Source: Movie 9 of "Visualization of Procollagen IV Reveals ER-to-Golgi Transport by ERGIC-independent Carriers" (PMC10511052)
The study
The authors put a cysteine-free GFP tag on the α1 chain of procollagen IV (cfSGFP2-col4a1) and film it in living HT-1080 human sarcoma cells, which also make their own collagen IV, to study how it travels from the endoplasmic reticulum (ER) to the Golgi. Ascorbic acid is added to the medium to start this transport.

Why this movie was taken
It pairs the tagged procollagen with RAB1A, a small GTPase that regulates ER-to-Golgi transport and is used as a marker of the ER-Golgi intermediate compartment. Green is cfSGFP2-col4a1; red is mScarlet-RAB1A; overlap looks yellow to orange. Single merged panel, no knockdown mentioned. No separate Golgi or ER marker is mentioned. The printed clock runs from 01:39:00 to 01:41:24 (h:min:s), probably counted from ascorbic acid addition, as in a related figure; about 51 distinct frames, so roughly 3 s apart. Scale bar 5 µm.

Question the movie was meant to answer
How does the position of procollagen IV, including any moving spots of it, relate to that of RAB1A over time?

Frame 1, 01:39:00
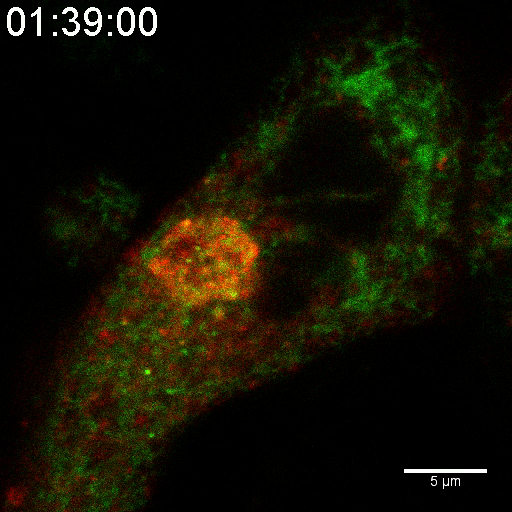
This HT-1080 cell is exporting procollagen IV, whose chains assemble in the ER into a triple-helical rod roughly 400 nm long, too long for a standard 60–90 nm COPII vesicle. Ascorbic acid keeps the prolyl hydroxylases active, and hydroxylation stabilises the helix so that it can leave the ER. RAB1A, in its GTP-bound form, recruits tethers to membranes moving between ER and Golgi. The movie asks whether procollagen travels in RAB1A-bearing carriers or in structures that lack it.

About 99 minutes in, probably counted from ascorbate addition, the cargo occupies several stations at once. Much tagged procollagen still lies in a reticular, patchy network around the dark nucleus, presumably ER, with little RAB1A there. Beside the nucleus, both proteins concentrate in a cluster about 6–7 µm across, probably the Golgi with adjoining intermediate compartment, although no Golgi marker confirms this. So some cargo has probably already arrived. In the cytoplasm beyond, RAB1A forms scattered patches, a few overlapping procollagen, while one compact procollagen spot about 5 µm from the cluster carries only a weak RAB1A excess, about 1.6 times its surroundings where distinct RAB1A patches exceed twice. That spot could be a carrier, an ER exit site or a post-Golgi vesicle; a single frame cannot show its direction.

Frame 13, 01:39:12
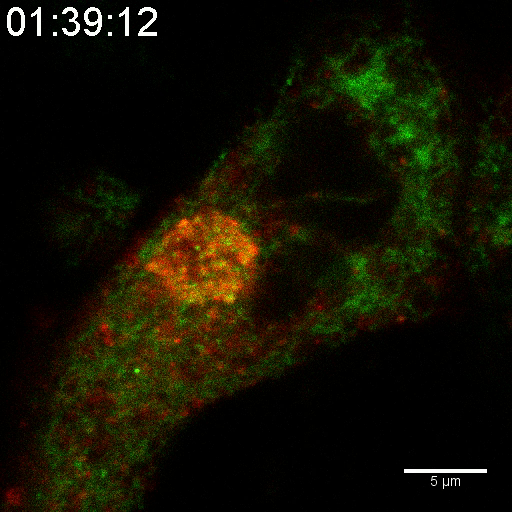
Procollagen is moving through the cytoplasm in small, mobile structures that carry little detectable RAB1A. If the brightest spot is the same one throughout, it moves about 1 µm toward the perinuclear cluster in the first 6 s, then about as far back, ending only about 0.6 µm from its start. That makes a fixed ER exit site less likely, but the reversal gives no sign of delivery to the Golgi. Dynein and kinesin alternating on microtubules could produce it, as could confined drift.

A second, fainter procollagen spot nearer the cell edge also shifts by about 1 µm, then disappears, probably by leaving the focal plane. It could instead have become the bright spot now seen, so identity is uncertain.

The cluster and the presumed ER network hold steady, and one small procollagen focus inside the cluster stays put. A RAB1A patch in the nearby cytoplasm changes shape but barely moves, and the bright spot does not join it.

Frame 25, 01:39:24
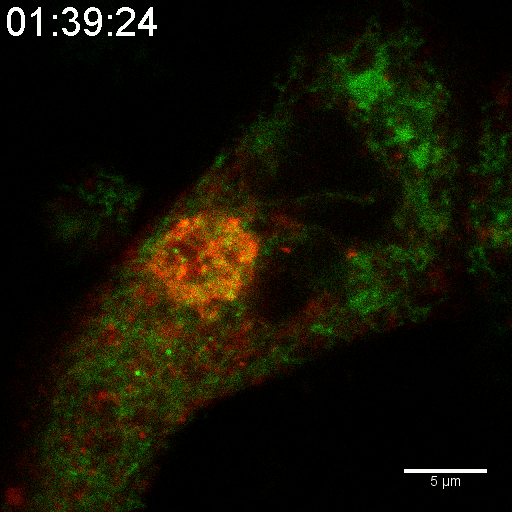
Procollagen is still out in the cytoplasm in compact structures with little detectable RAB1A, and here they mostly pause. The bright spot stays within about 0.3 µm of its starting point, so it is either an idle carrier or tethered. This weakens the earlier case against a fixed ER exit site, which relied on following one spot reliably.

A second procollagen spot appears within 6 s, about 2 µm away on the side toward the cluster. It probably entered the focal plane, though it could have just formed or arrived quickly. Both spots then shift about 0.25 µm together, keeping their spacing, so local cytoplasmic movement explains this better than separate motors.

RAB1A also marks small structures of its own near the nucleus. One at the cell edge briefly lies beside a procollagen focus, then is gone, too brief to show shared transport. The cluster keeps its place while its interior rearranges: the procollagen focus called stable earlier is lost, and two others stand out in a RAB1A-poor gap.

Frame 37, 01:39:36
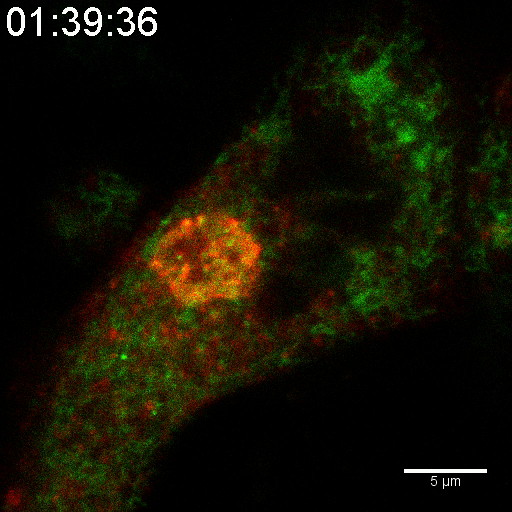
Procollagen-bearing structures are moving independently again, still with little detectable RAB1A. The inner of the two spots probably advances about 1.4 µm in 6 s, ending roughly 1 µm nearer the cluster and slightly elongated, then is lost. It could have left focus or merged with other signal, so delivery to the Golgi is not shown. The outer spot dims, then a bright one appears 1.3 µm from where it began, about as far from the cluster as before. If these pairings hold, shared cytoplasmic drift cannot explain the motion, and microtubule motors become likelier. A single fast spot running about 4 µm each way would also fit, so identities stay uncertain.

Farther out, a procollagen focus ends about 0.5 µm from a RAB1A patch: side by side rather than overlapping, perhaps contact, perhaps chance. Two RAB1A structures near the nucleus vanish in turn, with no procollagen following. Inside the cluster, one of the two procollagen foci in the gap persists, so cargo and RAB1A probably occupy partly separate domains there.

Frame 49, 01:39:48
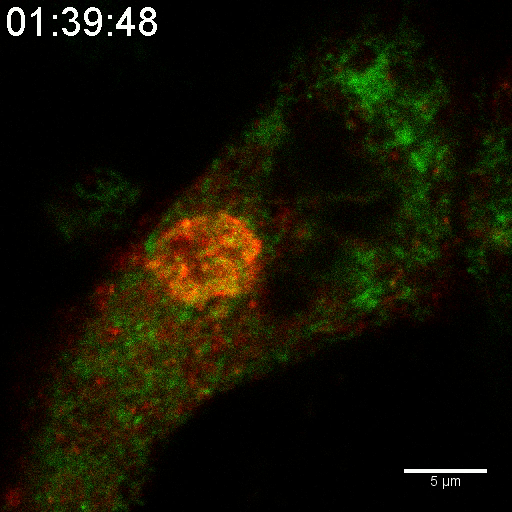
Procollagen is still moving in compact structures with little detectable RAB1A, but not toward the cluster. The bright spot probably crosses about 3 µm of cytoplasm in the first 6 s, ending about as far from the cluster as before. That averages about 0.5 µm/s, within the range of microtubule motors. Two RAB1A patches nearby hold position to within about 0.3 µm, so bulk cytoplasmic flow is unlikely. A different spot entering focus remains possible. By the end, no spot that bright remains nearby, so its fate is unknown.

The focus that lay beside a RAB1A patch seems to stay near it at first, with some overlap. It is then hard to follow, so lasting contact is not shown.

The gap inside the cluster keeps about two thirds of the cluster's average RAB1A and under half of its procollagen, so it is poor in both. Its procollagen focus dims by about a third but stays within 0.2 µm, as cargo held in one place would. A RAB1A-poor procollagen patch persists on the cluster's outer flank and becomes more compact; it could be adjoining ER or cargo near the Golgi.

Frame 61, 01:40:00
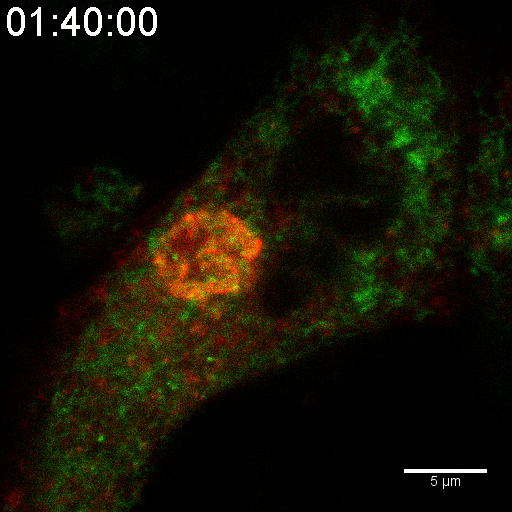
Procollagen again appears in compact cytoplasmic structures with little detectable RAB1A, though this interval gives no direction of travel. Within the last 6 s, one spot appears about 3 µm from the cluster, on the side away from the ER-rich region, and another roughly 10 µm from it. Neither stood out 6 s earlier. Both probably entered the focal plane or arrived quickly, although budding from nearby ER is possible. Neither can be securely linked to the spot lost earlier.

The cytoplasmic RAB1A patches behave differently: one fades and another stays within about 0.3 µm, neither matched by a procollagen spot. RAB1A may therefore mark other traffic there, or too little may be bound to the procollagen structures to detect.

Inside the cluster, the procollagen focus in the gap brightens again by 6 s, within about 0.2 µm of where it had dimmed, and holds position. It is therefore probably the same focus passing in and out of focus, not new cargo. It looks retained there, in a zone with less RAB1A than the rest of the cluster, but whether it lies in a Golgi cisterna cannot be told without a Golgi marker.

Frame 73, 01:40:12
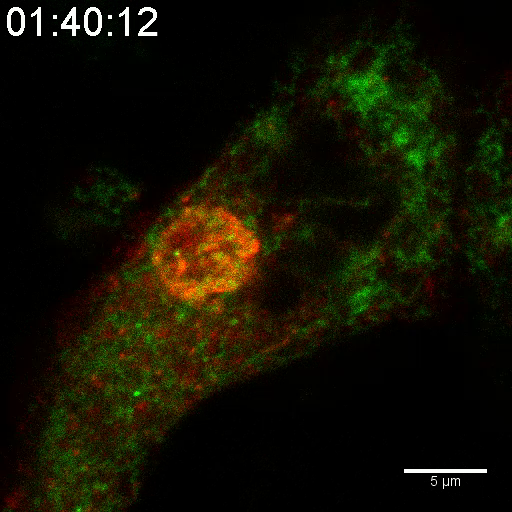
Tagged procollagen shows two behaviours: foci that stay in place and others that may be travelling, mostly still with little detectable RAB1A. About 3 µm from the cluster, one spot shifts only 0.4 µm in 6 s and is then lost. A faint focus about 0.7 µm away and another roughly 2 µm nearer the cluster could each be the same carrier, so inward movement is not secure. A second spot appears farther out by 6 s, then brightens within 0.4 µm of that place. It could be cargo gathering at an ER exit site, or a paused carrier coming into focus. A RAB1A patch lies about 0.9 µm from it, without merging. More than 11 µm from the cluster, an equally bright spot with a weak RAB1A excess appears by 6 s, and a bright spot lies 2.7 µm farther out after 6 s more. If they are one carrier, it runs outward at about 0.45 µm/s, so some spots may be leaving the Golgi region.

RAB1A now also marks a thin line, about 2–3 µm long, between nucleus and cell edge, with faint procollagen overlap. This is probably a tubule of the intermediate compartment, where RAB1A marks tubular and saccular elements in other cells (PMC4834429), possibly lying along a microtubule.

The procollagen focus in the cluster's RAB1A-poor gap brightens and stays within about 0.2 µm, strengthening the case for retention there.

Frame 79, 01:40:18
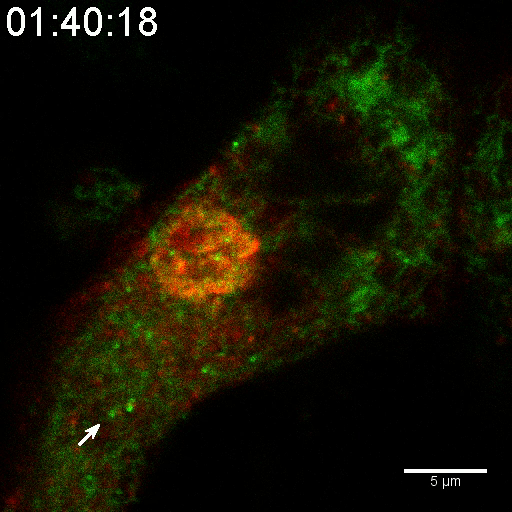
Procollagen again appears in more than one mobile structure, and the clearest displacement is away from the cluster. If the outer bright spot is the same one, it moves about 0.9 µm outward in 6 s, which weakens the last note's suggestion of cargo gathering at a fixed ER exit site. A slightly fainter procollagen focus, near the arrow the authors have now added, appears about 1.2 µm from it, farther out. Splitting, or a second carrier arriving or entering focus, would both fit. The bright spot may overlap a little RAB1A along one side, and the RAB1A patch that lay beside it is no longer distinct, so contact is possible but not shown.

New procollagen foci stand out near both cell edges, roughly 4 µm beyond the cluster's rim. One lies near the end of the earlier RAB1A line, now gone; whether that tubule delivered it is unknown.

Inside the cluster, the retained procollagen focus dims and shifts about 0.3 µm while others become distinct, so the case for retention is weaker.

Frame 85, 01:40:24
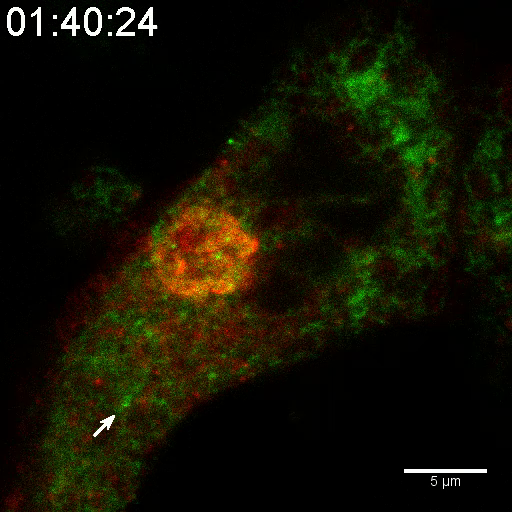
A procollagen structure is probably now travelling toward the cluster, still with little detectable RAB1A. The authors' arrow keeps the same offset from its target, implying that they follow the fainter, outer of the two foci. On that reading it moves about 1.1 µm inward in 6 s, roughly 0.2 µm/s, as a dynein-driven carrier could, and remains about 7 µm from the cluster. The brighter focus is then unaccounted for; alternatively it stays within 0.4 µm while the fainter one is lost, or the two merge. The remaining signal is dimmer and drawn out toward the cluster's side, fitting a stretched or moving carrier. This makes net outward travel, favoured last time, less convincing.

A RAB1A patch about 2 µm away brightens without moving or joining it. Near the cell edges, two procollagen foci shift only 0.4–0.6 µm and another dims in place.

Inside the cluster, two procollagen foci hold within about 0.1 µm, partly restoring the case for retention.

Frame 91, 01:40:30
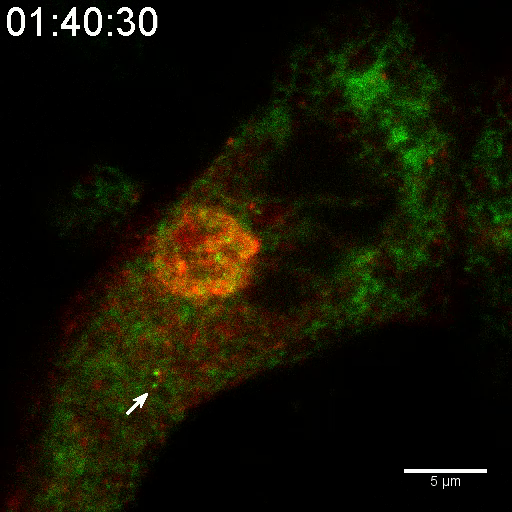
Procollagen is probably still travelling toward the cluster, and faster than before. The drawn-out signal is gone, and two compact foci about 0.75 µm apart lie 2.1–2.6 µm from its last place after 6 s, 1.5–2.3 µm of that toward the cluster. If they are the same cargo, it averages roughly 0.4 µm/s, compatible with dynein-driven transport, and is still about 5 µm or more from the cluster, so arrival is not shown. The pair could be a divided carrier, two carriers travelling together, or a new one entering focus. The authors' arrow supports the inward reading but does not choose between them.

Some RAB1A now borders and partly overlaps the inner focus, while the outer one has little. This could be association or a chance encounter, and if the channels were recorded in sequence, motion could offset a shared label. At the cell edge on the nuclear side of the cluster, RAB1A appears where a procollagen focus has just gone, perhaps one structure changing composition, perhaps replacement by another.

Two foci inside the cluster again hold within about 0.1 µm, further supporting retention.

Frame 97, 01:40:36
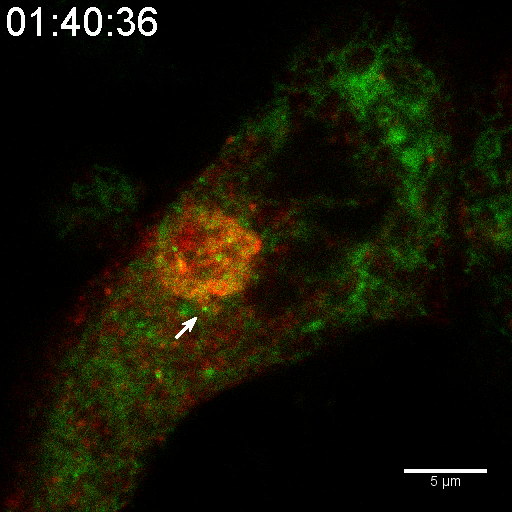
The procollagen carrier the authors are following has probably made a fast run to the edge of the Golgi-like cluster, again with little detectable RAB1A. The two foci part: the inner one stays within about 0.2 µm, while the arrow's similar offset identifies the outer one with a compact spot now about 0.7 µm or less from the cluster. That is roughly 5.6 µm in 6 s, or 0.9 µm/s, too directed for diffusion and within dynein's range. It stops about 0.7 µm from a RAB1A patch that has lain just outside the cluster for several frames, without coinciding with it, so RAB1A membranes are near the arrival point. A new carrier entering focus there cannot be excluded, and fusion is not shown. This argues against a pair travelling together, suggested last time.

The focus left behind now overlaps the RAB1A that had bordered it, making association more plausible, so cytoplasmic procollagen structures may differ in RAB1A content. Another focus brightens in place near the cell edge.

Inside the cluster, one procollagen focus holds within 0.1 µm. Another, toward the cell edge, brightens again within about 0.2 µm of where it had dimmed 6 s earlier; it is probably the focus retained there before, not newly arrived cargo.

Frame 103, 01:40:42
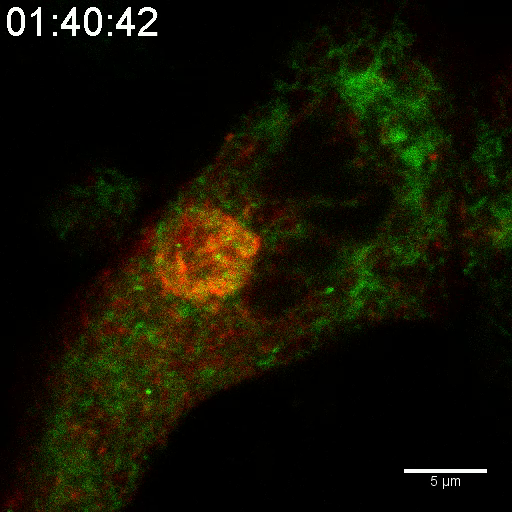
The cargo the authors were following is no longer distinct at the edge of the Golgi-like cluster, and their arrow has gone. Docking and fusion would explain this, because procollagen merging into a compartment already full of it would lose its outline. However, no new focus brightens at the adjoining rim, so departure from the focal plane fits equally well and delivery remains unproven.

The focus left behind probably moves about 1.2 µm away from the cluster in 6 s. It is now compact, with little detectable RAB1A, so the overlap reported last time was brief or coincidental, or RAB1A came off; association is less convincing. A separate carrier entering focus is also possible. Elongated procollagen structures appear near the cell edge and just outside the cluster, perhaps tubular carriers or short ER segments, and a compact spot appears near the presumed ER, its origin unseen.

Inside the cluster, one procollagen focus holds within 0.1 µm, again fitting retention, while the far-side one shifts about 0.3 µm.

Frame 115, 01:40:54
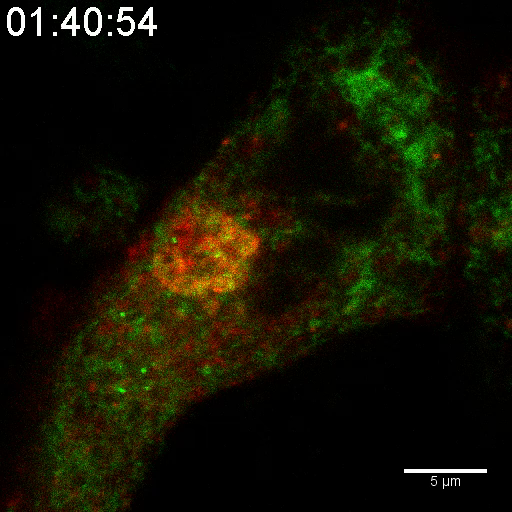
Procollagen is probably moving toward the Golgi-like cluster again, but slowly and still with little detectable RAB1A. If the bright spot keeps its identity, it advances about 0.7 µm in each 6 s step, averaging roughly 0.1 µm/s, and ends about 5 µm from the cluster. That is slow for uninterrupted dynein transport, so brief runs with pauses, or drift, would fit. A fainter focus appears beside it and is left behind, while an elongated one appears about 1.7 µm away by the end. The bright spot could instead have become that elongated one, which would mean outward travel. By the end another spot, nearly as bright and also without RAB1A excess, appears about 3 µm from the cluster, its origin unseen.

A compact procollagen spot lies beneath the cluster at 6 s, about 0.7 µm from where the arrowed carrier stopped, then is lost. It could be that cargo moving along the rim, which leaves delivery open. A procollagen focus near the cell edge has stayed within about 0.6 µm since 01:40:18, so it could be an exit site or a tethered carrier; most other recent structures are gone or faint, as carriers crossing the focal plane would be.

RAB1A strengthens in a patch just outside the cluster, with no matching procollagen spot. Inside, one procollagen focus holds within about 0.2 µm while the other shifts about 0.4 µm, so the first supports retention better.

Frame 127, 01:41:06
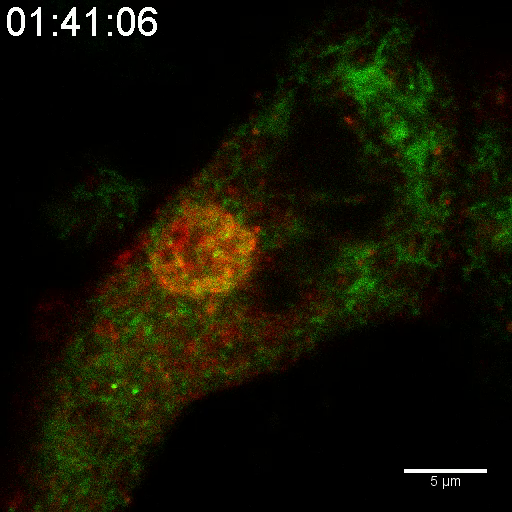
The spots seem to have reversed: procollagen is no longer approaching the Golgi-like cluster, so the slow inward travel in the last note was at best temporary. By 6 s only one cytoplasmic spot stands out, about 0.5 µm farther from the cluster if it is the earlier bright one. By 12 s two bright spots lie 1.3 µm apart, both farther out still. Splitting could explain the pair, as could a second carrier arriving. Equally, they sit within about 0.5 and 0.7 µm of the elongated and faint foci seen at the start, so two nearly stationary structures, such as ER exit sites, may have dimmed or left focus and returned. The one nearer the cell edge carries a distinct RAB1A signal, about twice its surroundings and centred on the procollagen, while its neighbour has none. So these bright structures are not uniformly free of RAB1A.

The RAB1A patch outside the cluster holds for 6 s, then shifts about 1 µm away along the cell margin without procollagen, suggesting separate RAB1A traffic or membrane remodelling.

Inside, the focus nearer the nucleus stays within about 0.2 µm, while the one nearer the cell edge holds, then dims, so retention there may be temporary.

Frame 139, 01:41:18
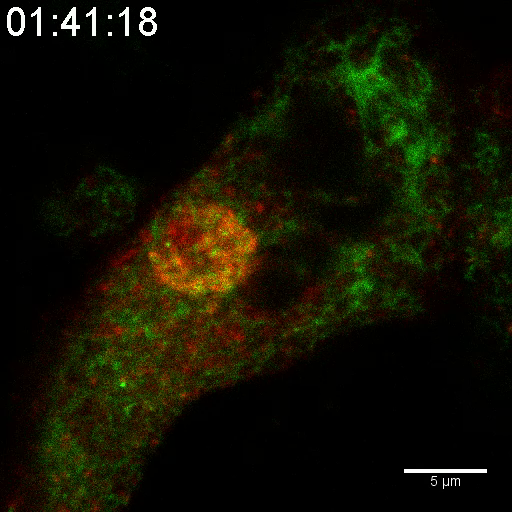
Procollagen in the cytoplasm is shuttling rather than advancing, and now with little detectable RAB1A. Of the two bright spots, only one remains after 6 s. If it is the one nearer the cell edge, it moves about 1.2 µm away from the Golgi-like cluster, then about 1.4 µm back, ending 0.5 µm from its start and about 6 µm from the cluster. Each leg averages at least 0.2 µm/s, so opposing motors or a loosely tethered carrier are possible. The excursion weakens the last note's suggestion of two nearly stationary exit sites, though different spots crossing focus remain possible. The RAB1A that coincided with that spot is gone by 6 s and does not return, so either the association was brief or this is a different spot.

RAB1A near the cell margin stretches into a streak about 2 µm long, perhaps a tubule, without matching procollagen.

Inside the cluster, a procollagen-poor zone persists, holding over 80% of the cluster's average RAB1A but only about 40% of its procollagen. The focus beside it, near the cell-edge rim, cannot be seen at 6 s and is back by 12 s within about 0.2 µm of its last place. That fits one retained focus flickering through the focal plane better than a new arrival. The persisting zone supports partly separate domains.

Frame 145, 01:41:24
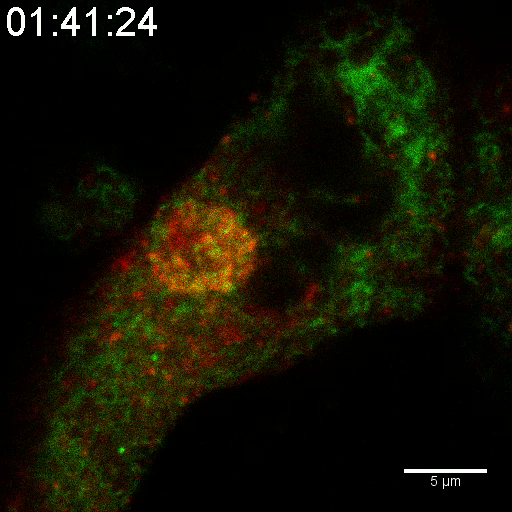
Procollagen is still moving through the cytoplasm in compact structures with little detectable RAB1A, but direction is ambiguous. The bright spot's place is empty after 6 s. A similarly bright spot lies about 4 µm away, farther from the Golgi-like cluster, and a fainter one about 2.5 µm away on the cluster side, still some 4 µm from its edge. Travel to either would average 0.7 or 0.4 µm/s, within the range of microtubule motors. Brightness favours the outward run, which would exceed the last note's local shuttling, but splitting or new carriers entering focus also fit. A RAB1A focus lies about 0.8 µm from the inner spot without merging.

The RAB1A streak near the cell margin becomes a compact patch without procollagen, so a lasting tubule is unlikely. Inside the cluster, the procollagen-poor zone that retains RAB1A persists, while the flickering procollagen focus beside it is out of sight again; it has dimmed and returned before, so its loss need not mean that cargo left. The movie ends with RAB1A and procollagen overlapping in the cluster, yet largely separate in the brightest mobile spots.

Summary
In HT-1080 cells, procollagen IV folds in the ER. Ascorbate supports its hydroxylation and thus its export to the Golgi, while RAB1A recruits tethers to membranes on that route. Throughout 01:39:00–01:41:24, much tagged procollagen stays in presumed ER around the nucleus, with little RAB1A. Both proteins concentrate in a juxtanuclear cluster, probably the Golgi with adjoining intermediate compartment, so the cell seems to hold cargo at several stages at once.

Between these pools, compact procollagen spots pause, reverse and sometimes run, mostly with little detectable RAB1A. The carrier followed by the authors' arrow probably moves inward at 0.2–0.4 µm/s (01:40:18–01:40:30), then at about 0.9 µm/s to the cluster's edge by 01:40:36, as dynein could drive. It is indistinct by 01:40:42; fusion, focus loss and movement along the rim all fit. Other bright spots may run outward (01:40:06–01:40:12 and by 01:41:24) or shuttle locally (01:41:06–01:41:18), so some could be post-Golgi carriers. One focus near the cell edge stays put from 01:40:18 to 01:41:00, and inside the cluster procollagen foci dim and return at nearly fixed sites, which fits retained cargo rather than repeated arrivals. The overall distribution barely changes.

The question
The movie answers this partly. Procollagen and RAB1A overlap in the juxtanuclear cluster throughout, though they are unevenly mixed (correlation about 0.5–0.7). Most bright mobile procollagen spots show no RAB1A above nearby cytoplasm (for example 01:39:36, 01:40:12, 01:41:24), including the arrowed carrier as it apparently reaches the cluster (01:40:36), where a separate RAB1A patch lies about 0.7 µm away. About one sighting in five does show an excess, weakly at 01:39:00 and 01:40:06, and more clearly at 01:40:30–01:40:36 and 01:41:06. No spot is seen travelling steadily with RAB1A. In related live imaging, more than half of procollagen X carriers overlapped RAB1B (PMC11930776), so visible co-transport is possible for another collagen. This suggests that some procollagen IV moves in carriers with little RAB1A. It does not show that RAB1A is dispensable: low or transient amounts could go undetected, and RAB1A may act before departure or at tethering. Frames 6 s apart, uncertain spot identity, a single focal plane and no Golgi marker leave origin and delivery unproven.

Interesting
1. The side of the cluster nearest the cell edge keeps a procollagen-poor zone, with 30–50% of the cluster's average procollagen, from 01:39:00 to 01:41:24. Its RAB1A is about 70% of the cluster average at first and about 85–90% from 01:40:36. It could be intermediate compartment or Golgi membrane that excludes this cargo. I am fairly confident it persists, but not what it is, and a change of focal plane could explain the RAB1A rise. ERGIC-53, GM130 and TGN46 labelling with volumetric imaging would test this.

2. At the cell edge near the nucleus, a bright procollagen focus (01:40:18–01:40:24) gives way within 6 s to RAB1A at almost the same place, which stays near there until about 01:41:00 and is clear again at 01:41:24. Cargo may leave a fixed exit site that then gains RAB1A, or unrelated structures may swap. I am fairly confident of the sequence, not of the cause; fast simultaneous two-channel imaging with SEC16 would help.

3. A thin procollagen line crosses the dark nuclear area throughout, with RAB1A near one end at 01:41:24. It may be ER or nuclear envelope in a nuclear groove. I am confident of the line, moderately of this reading; lamin and ER markers in 3D would test it.

